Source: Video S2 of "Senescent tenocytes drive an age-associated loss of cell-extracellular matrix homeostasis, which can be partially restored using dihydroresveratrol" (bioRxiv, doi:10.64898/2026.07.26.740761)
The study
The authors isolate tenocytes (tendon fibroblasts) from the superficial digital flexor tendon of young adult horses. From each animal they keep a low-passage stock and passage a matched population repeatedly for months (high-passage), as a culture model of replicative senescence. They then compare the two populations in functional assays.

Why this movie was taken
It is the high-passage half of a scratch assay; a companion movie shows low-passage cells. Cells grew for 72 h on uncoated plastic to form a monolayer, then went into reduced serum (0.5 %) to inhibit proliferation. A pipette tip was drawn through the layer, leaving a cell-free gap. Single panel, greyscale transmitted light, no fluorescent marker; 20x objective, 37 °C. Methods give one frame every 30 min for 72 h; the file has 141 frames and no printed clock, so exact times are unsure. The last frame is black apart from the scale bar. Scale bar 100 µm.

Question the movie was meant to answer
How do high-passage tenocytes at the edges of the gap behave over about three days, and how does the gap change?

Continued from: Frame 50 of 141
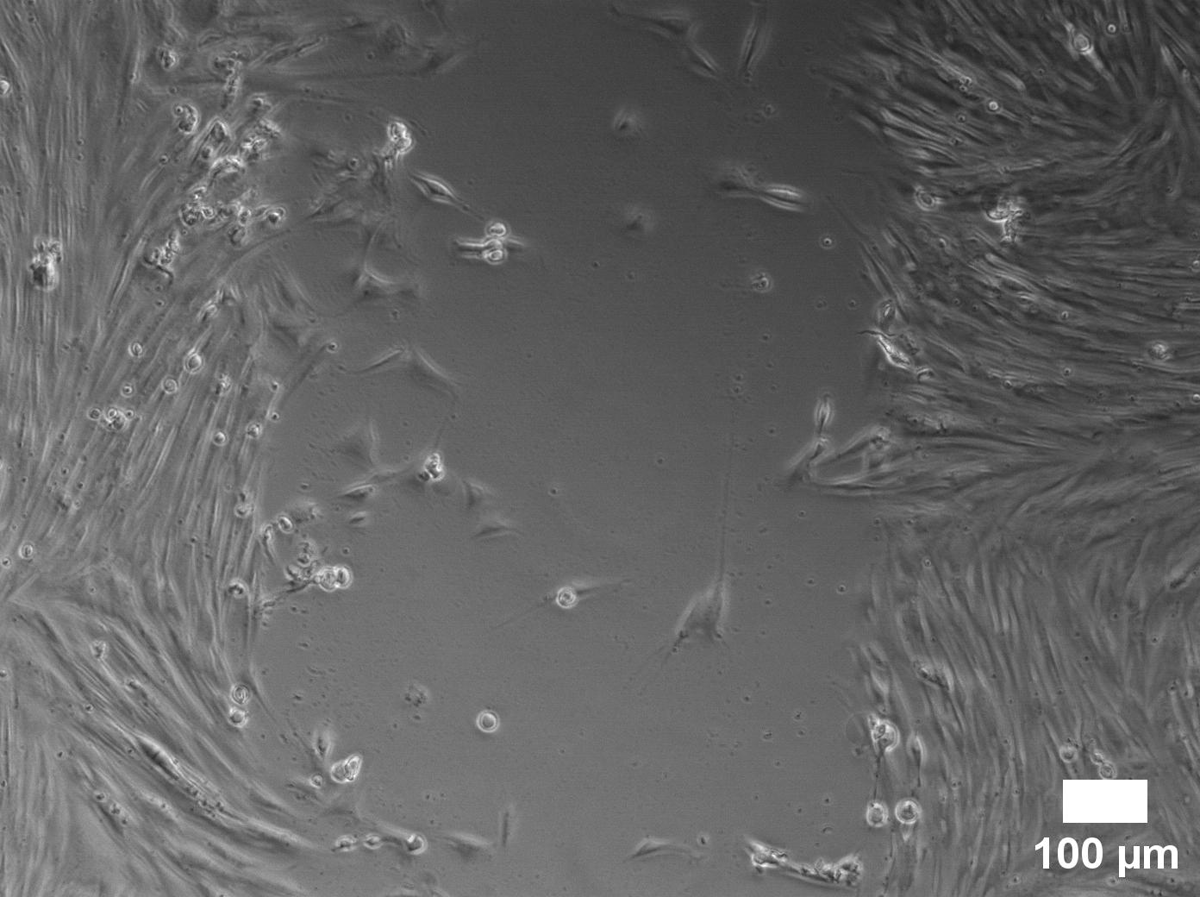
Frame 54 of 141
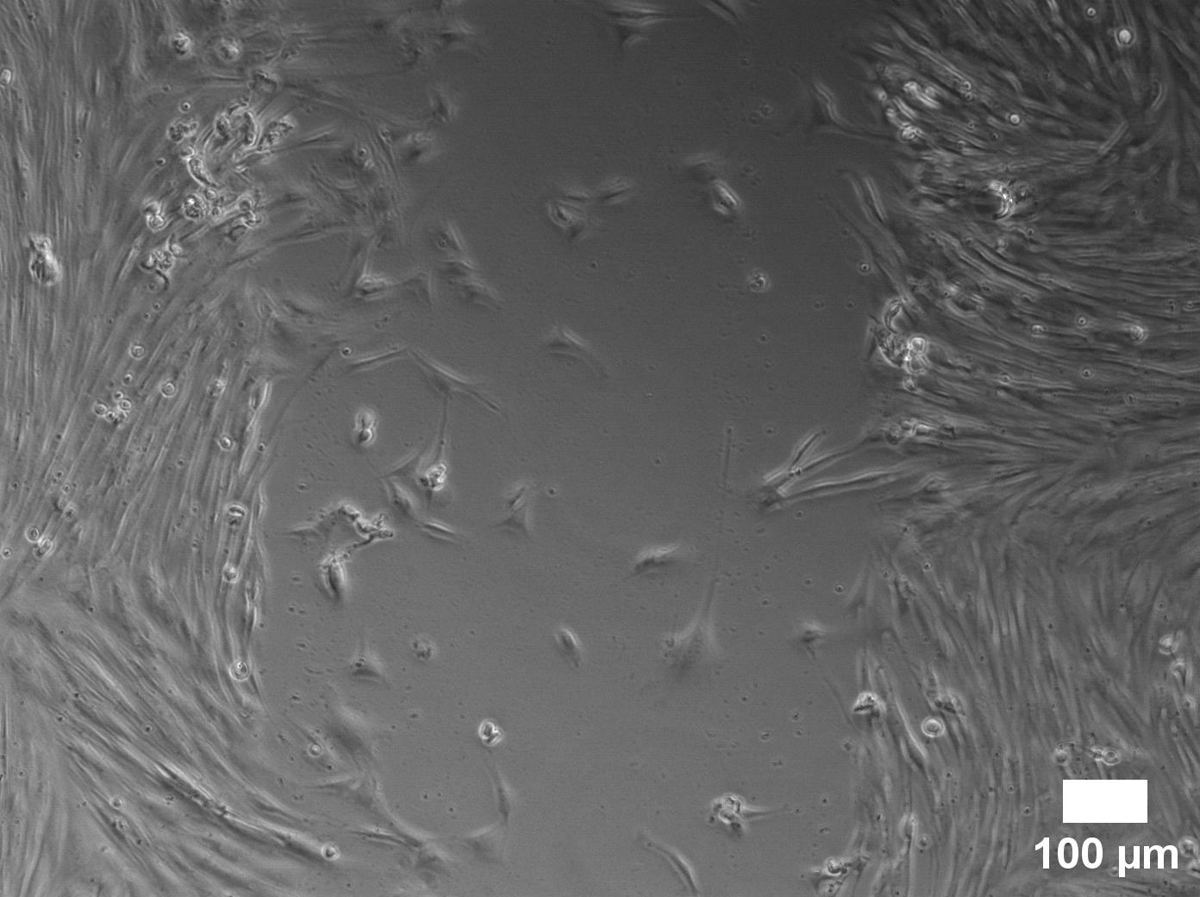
Division is now supplying the gap with new motile cells while the wider sheet still lags. In the open area beyond the clump-strewn margin, one flat, well-spread tenocyte draws in its lamella, becomes two-lobed within about an hour, then starts to re-flatten. This sequence from spread to cleaved supports mitosis over detachment. Farther out, a rounded cell touching a spindle neighbour gives way to spindle cells, at least one probably a daughter, and two of them part to roughly 150 µm in a nominal 1.5 hours. Such separation could reflect contact repulsion plus persistent migration, and it spreads cells without moving the margin.

A debris-bearing group that had hung by a strand from the smooth parallel edge loses that link and becomes an island of cells, leaving the straight edge behind. A refractile clump opposite also breaks apart, and one piece, apparently carried by a cell, moves some 80 µm gapward. Higher up, aligned cells begin filling in behind the leaders, a modest collective gain. The long-tailed cell shifts about 50 µm, its tail still attached.

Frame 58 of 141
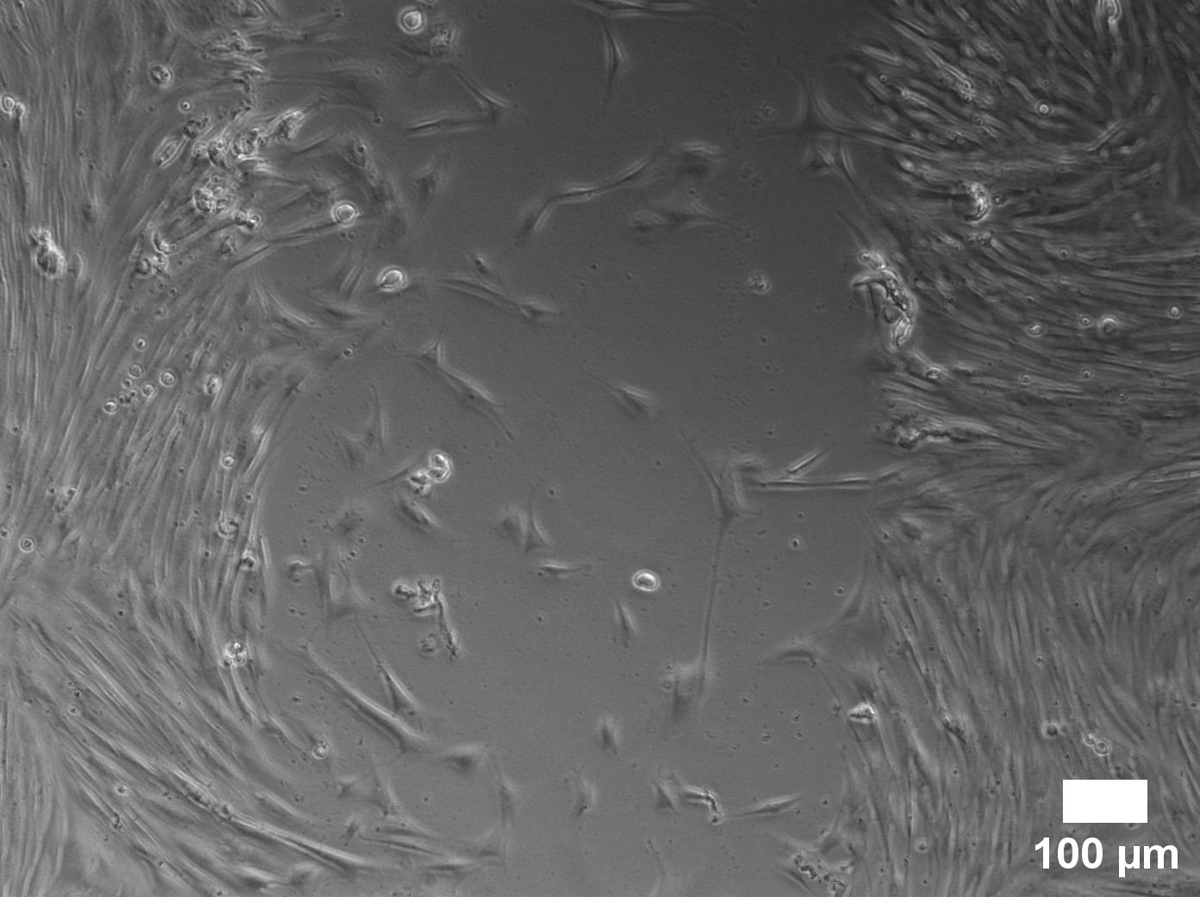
The oblique tenocyte stream now breaks up and rebuilds itself, partly by division. Its flat leader gains some 50 µm, mostly in the first hour, then stalls on reaching the long-tailed cell's tail. Behind it a stream cell rounds, loosening the bridge to the sheet, and re-elongates along the stream axis within a nominal hour. A two-lobed cell flattens just below. Daughters probably re-adhere along their neighbours' orientation, so division can keep a stream going as well as interrupt it.

In the open gap, the dividing cell noted earlier flattens into what look like two daughters, while a spindle cell rounds, is two-lobed half an hour later and has not yet re-flattened, so it is probably finishing mitosis. Other free cells stretch end to end without closing ranks. The debris-bearing island moves about 100 µm deeper, leaving flat cells behind, so living cells probably haul the clump. The margin under the opposite clump stays put: dispersal still outpaces sheet advance.

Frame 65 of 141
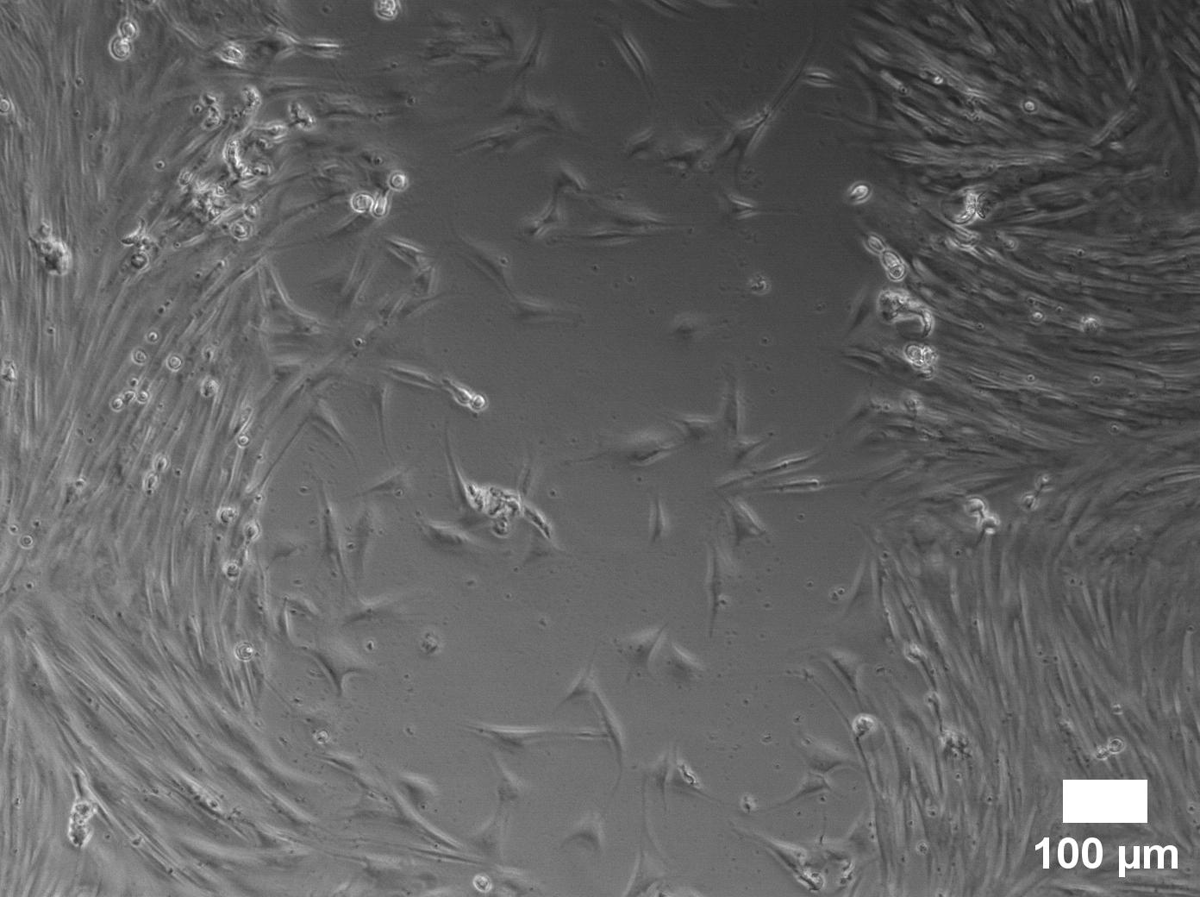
The tenocytes increasingly fill the gap by dividing and scattering. Over a nominal 3.5 hours, the already two-lobed cell in the open area re-flattens into what look like two overlapping cells, completing its division. Beyond the clump-strewn margin, two neighbouring cells become two-lobed about half an hour apart, then re-spread. One nearby cell, already round an hour before this interval, stays so for another two hours, then elongates and appears lobed among other refractile bodies, suggesting slow mitosis or poor re-adhesion.

The long-tailed cell shows what its tail was doing: it rounds, jumps some 130 µm back along the tail within a nominal half hour, then re-spreads as a spindle. Its front adhesions probably let go while the anchored tail stayed under tension, erasing most of its recent gain. Whether it divided is unclear.

Two debris-bearing groups converge, one travelling about 140 µm, into a star-shaped island with living cells extending from it. Free cells form more contacts, but the opposite clump fragments without its margin advancing. The sheets remain roughly 700 µm apart at their straight edges.

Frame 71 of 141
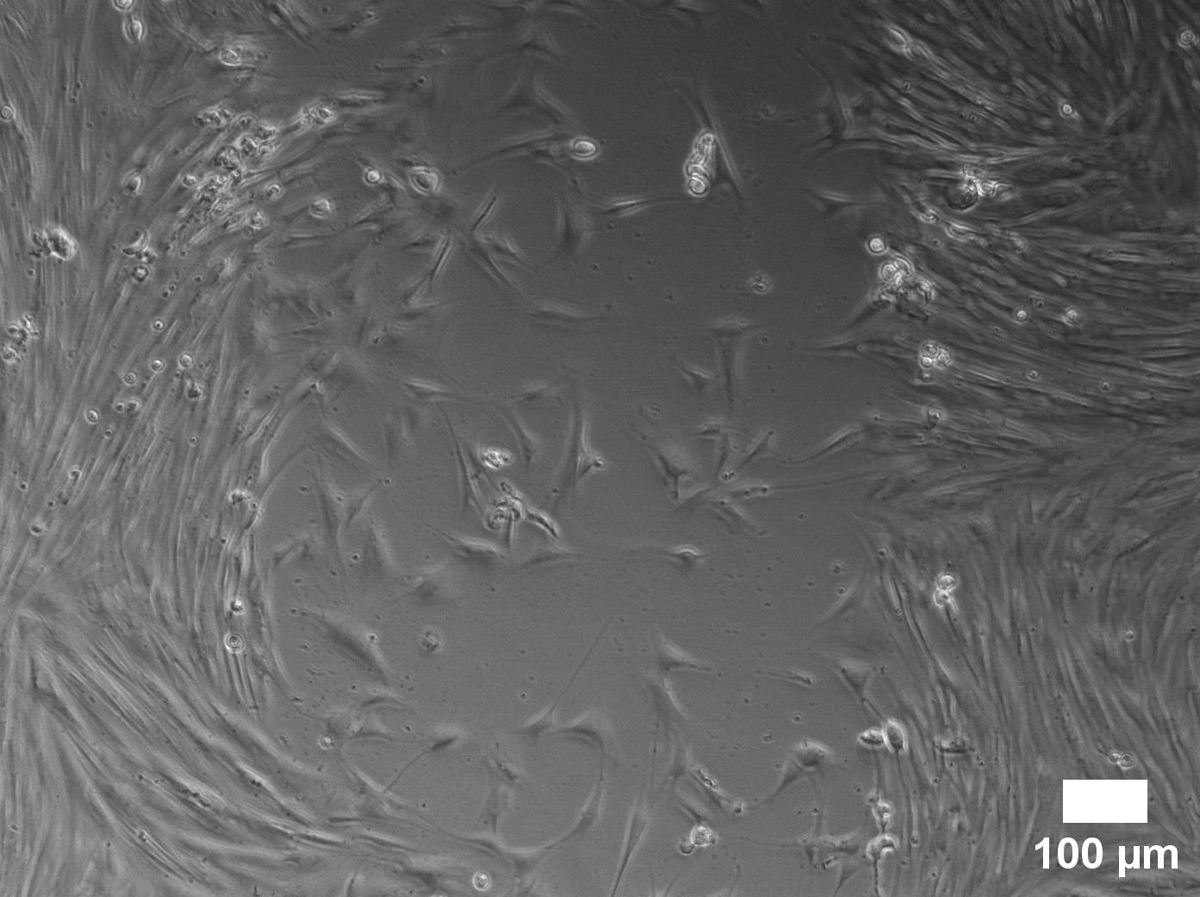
The tenocytes are now dividing fast enough to visibly populate the gap. Near the tip of the oblique stream, two separate spread cells round up almost together, become two-lobed half an hour later, and have re-flattened into spindles by the next frame. Their nominal rounded phase of about an hour argues for brisk, completed mitosis, so adhesion disassembly and rebuilding work well in this dividing subset. Their progeny and neighbours form a star-shaped cluster of mixed orientations, so crowding has not yet imposed alignment here.

Not all rounding is so clean: higher in the gap, refractile cells gather into a multi-lobed chain beside a spindle cell, either adjacent divisions or blebbing, dying cells.

The margin beneath the opposite clumps, stationary until now, sends thin leaders roughly 70–80 µm past the debris, which therefore slowed rather than blocked exit. The straight parallel edges hardly move, although a cell rounded there for about two hours becomes a pair, probably after division.

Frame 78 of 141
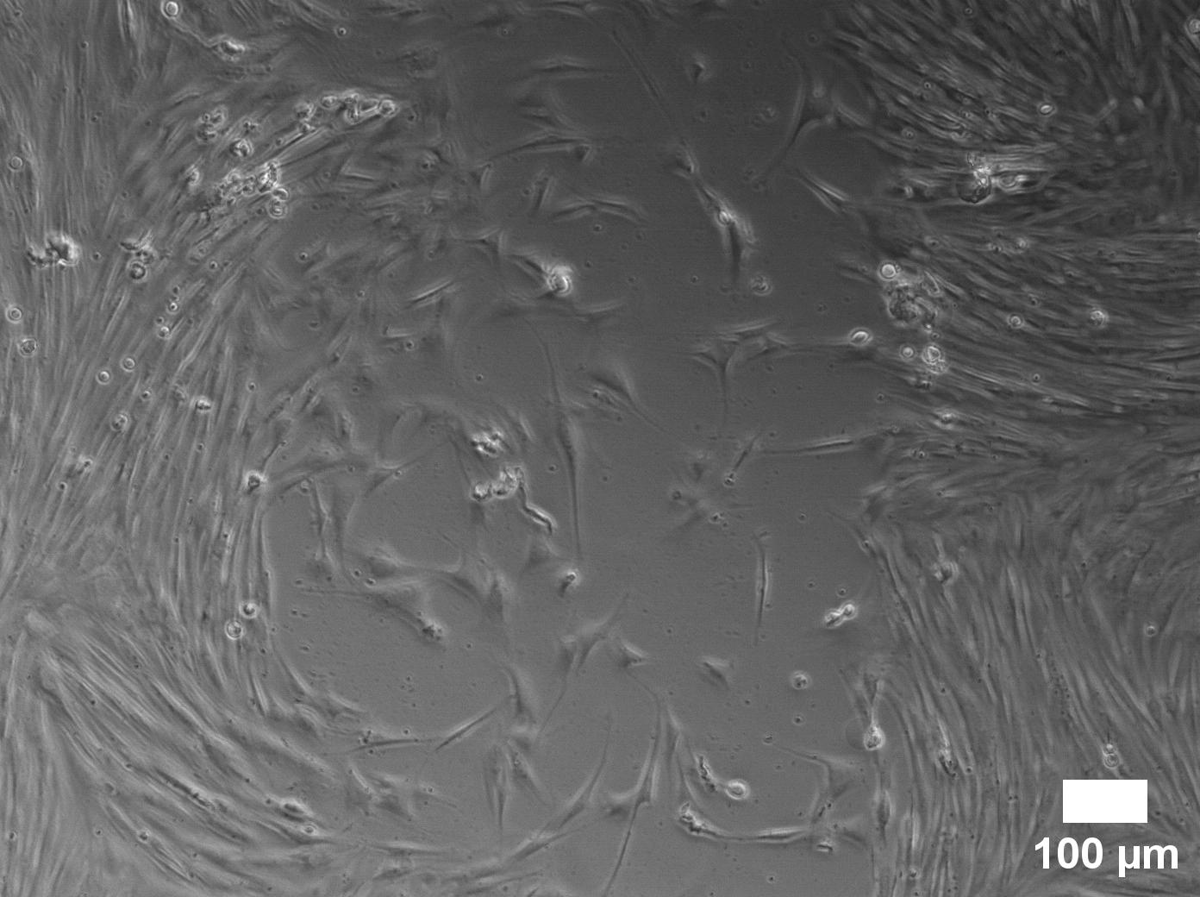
The tenocytes are starting to link into a loose network across the gap, although the sheets' straight edges stay roughly 700 µm apart. From the oblique margin, thin leaders reach a T-shaped free cell and form a chain back to the sheet. Elsewhere cells meet end to end, leaving bare pockets between strands. Contact guidance along neighbours probably helps, but order remains local: the star-shaped cluster thins as one cell travels about 130 µm away and a long process withdraws.

Division keeps adding cells. Below the clump-strewn margin and beside a straight edge, spread cells round and become two-lobed within about an hour. The doubtful refractile chain gives way to elongated cells carrying a small bright remnant, which favours division and re-adhesion over wholesale death.

Debris at the upper clump-strewn margin shifts about 70 µm gapward with aligned cells beneath, so this part of the sheet is probably advancing collectively.

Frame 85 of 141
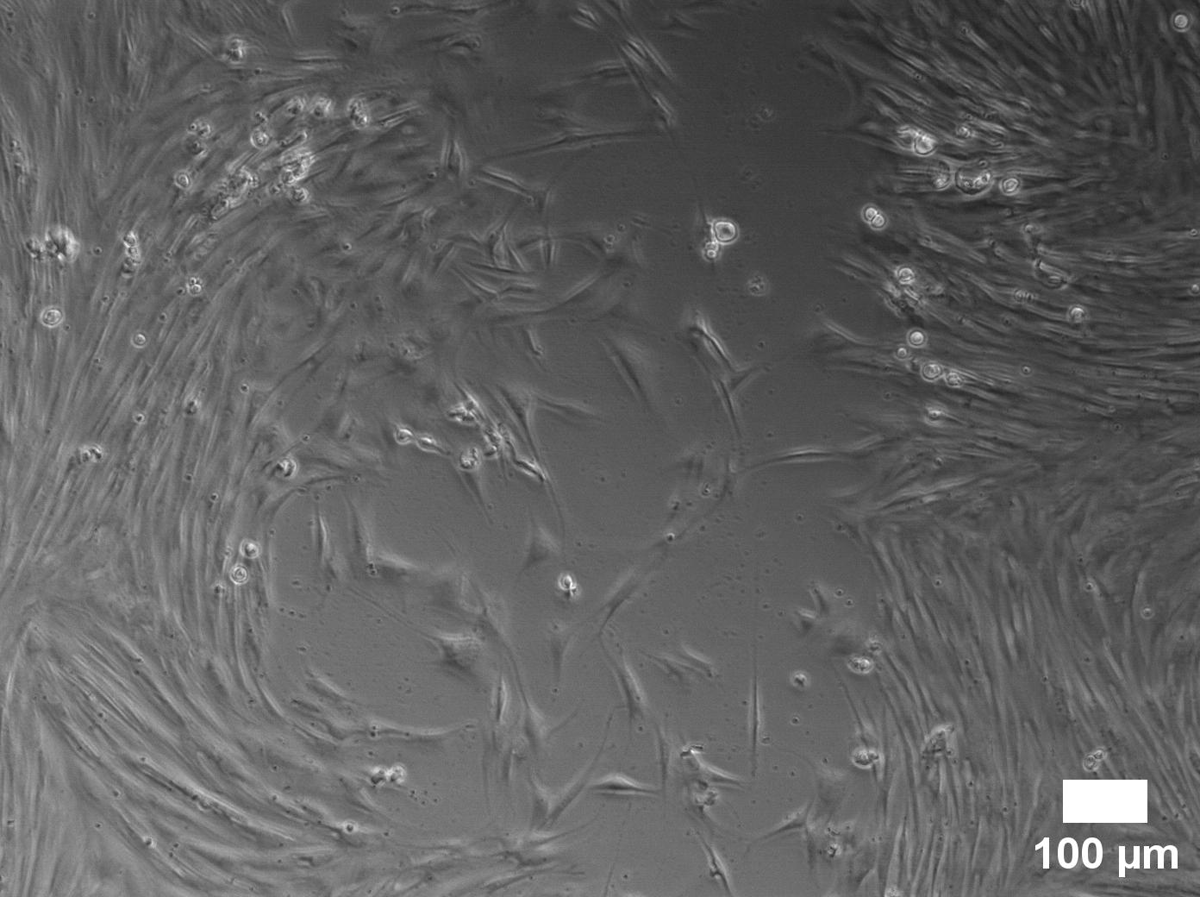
The tenocyte network proves temporary: cells break links as readily as they make them. Over a nominal 3.5 hours, the T-shaped cell narrows its link toward the oblique margin, draws in its side arms and swings into a spindle running along the cut. Its lower end now meets another margin leader and a diagonal strand of free cells. Probably adhesions and tension are redistributed, so the strand changes route without pulling the sheet forward.

Rounding has mixed outcomes. Below the clump-strewn margin, cells round or become lobed and re-flatten within about an hour, thickening a patch of spindle cells. A two-lobed cell beside the straight edge also re-spreads, more slowly. The mid-gap cell carrying the bright remnant, however, rounds within half an hour and stays lobed for about three hours, so my earlier preference for division and re-adhesion there is weakened; stalled mitosis or death is possible.

The straight edges still barely move.

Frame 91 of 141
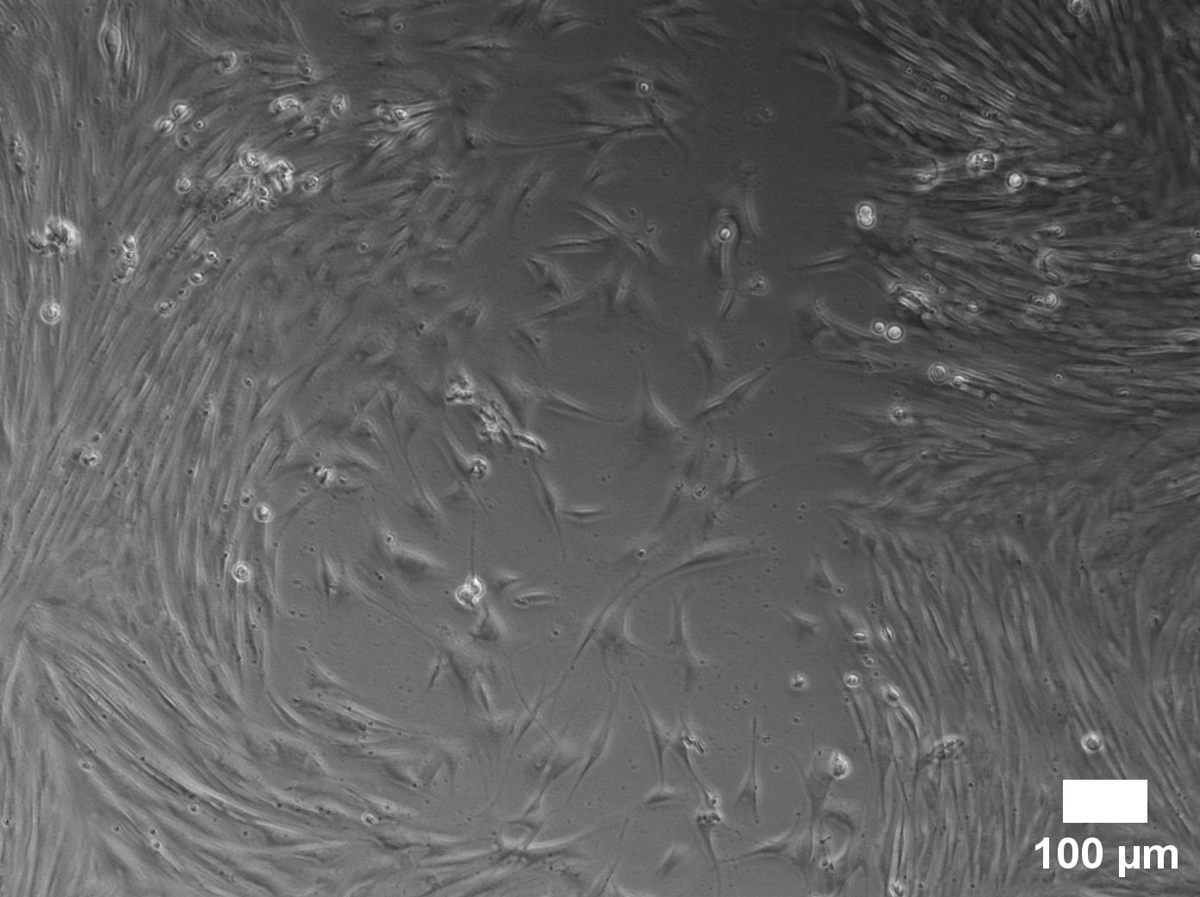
The tenocytes keep populating the gap through repeated, mostly brisk divisions, and the recovery of one stalled cell tempers my concern about death. The mid-gap cell carrying the bright remnant stays rounded for another 1.5 hours or so, then flattens into what look like two spindle cells. Slow mitosis or delayed re-adhesion now seems likelier than death, and the remnant may just be attached debris.

Others are quicker: a horizontal spindle near the lower island becomes two-lobed within a nominal half hour, and a triangular cell below the upper debris island rounds, cleaves and re-flattens in about two hours. A cell in the crowded area behind the clump-strewn margin also completes this sequence, so free space is not required for division.

The diagonal strand partly reorganises around a long, curved cell, while the star-shaped cluster loosens into scattered spindles. Cells also fan into bare plastic below the clump-strewn margin, yet the straight edges still barely move.

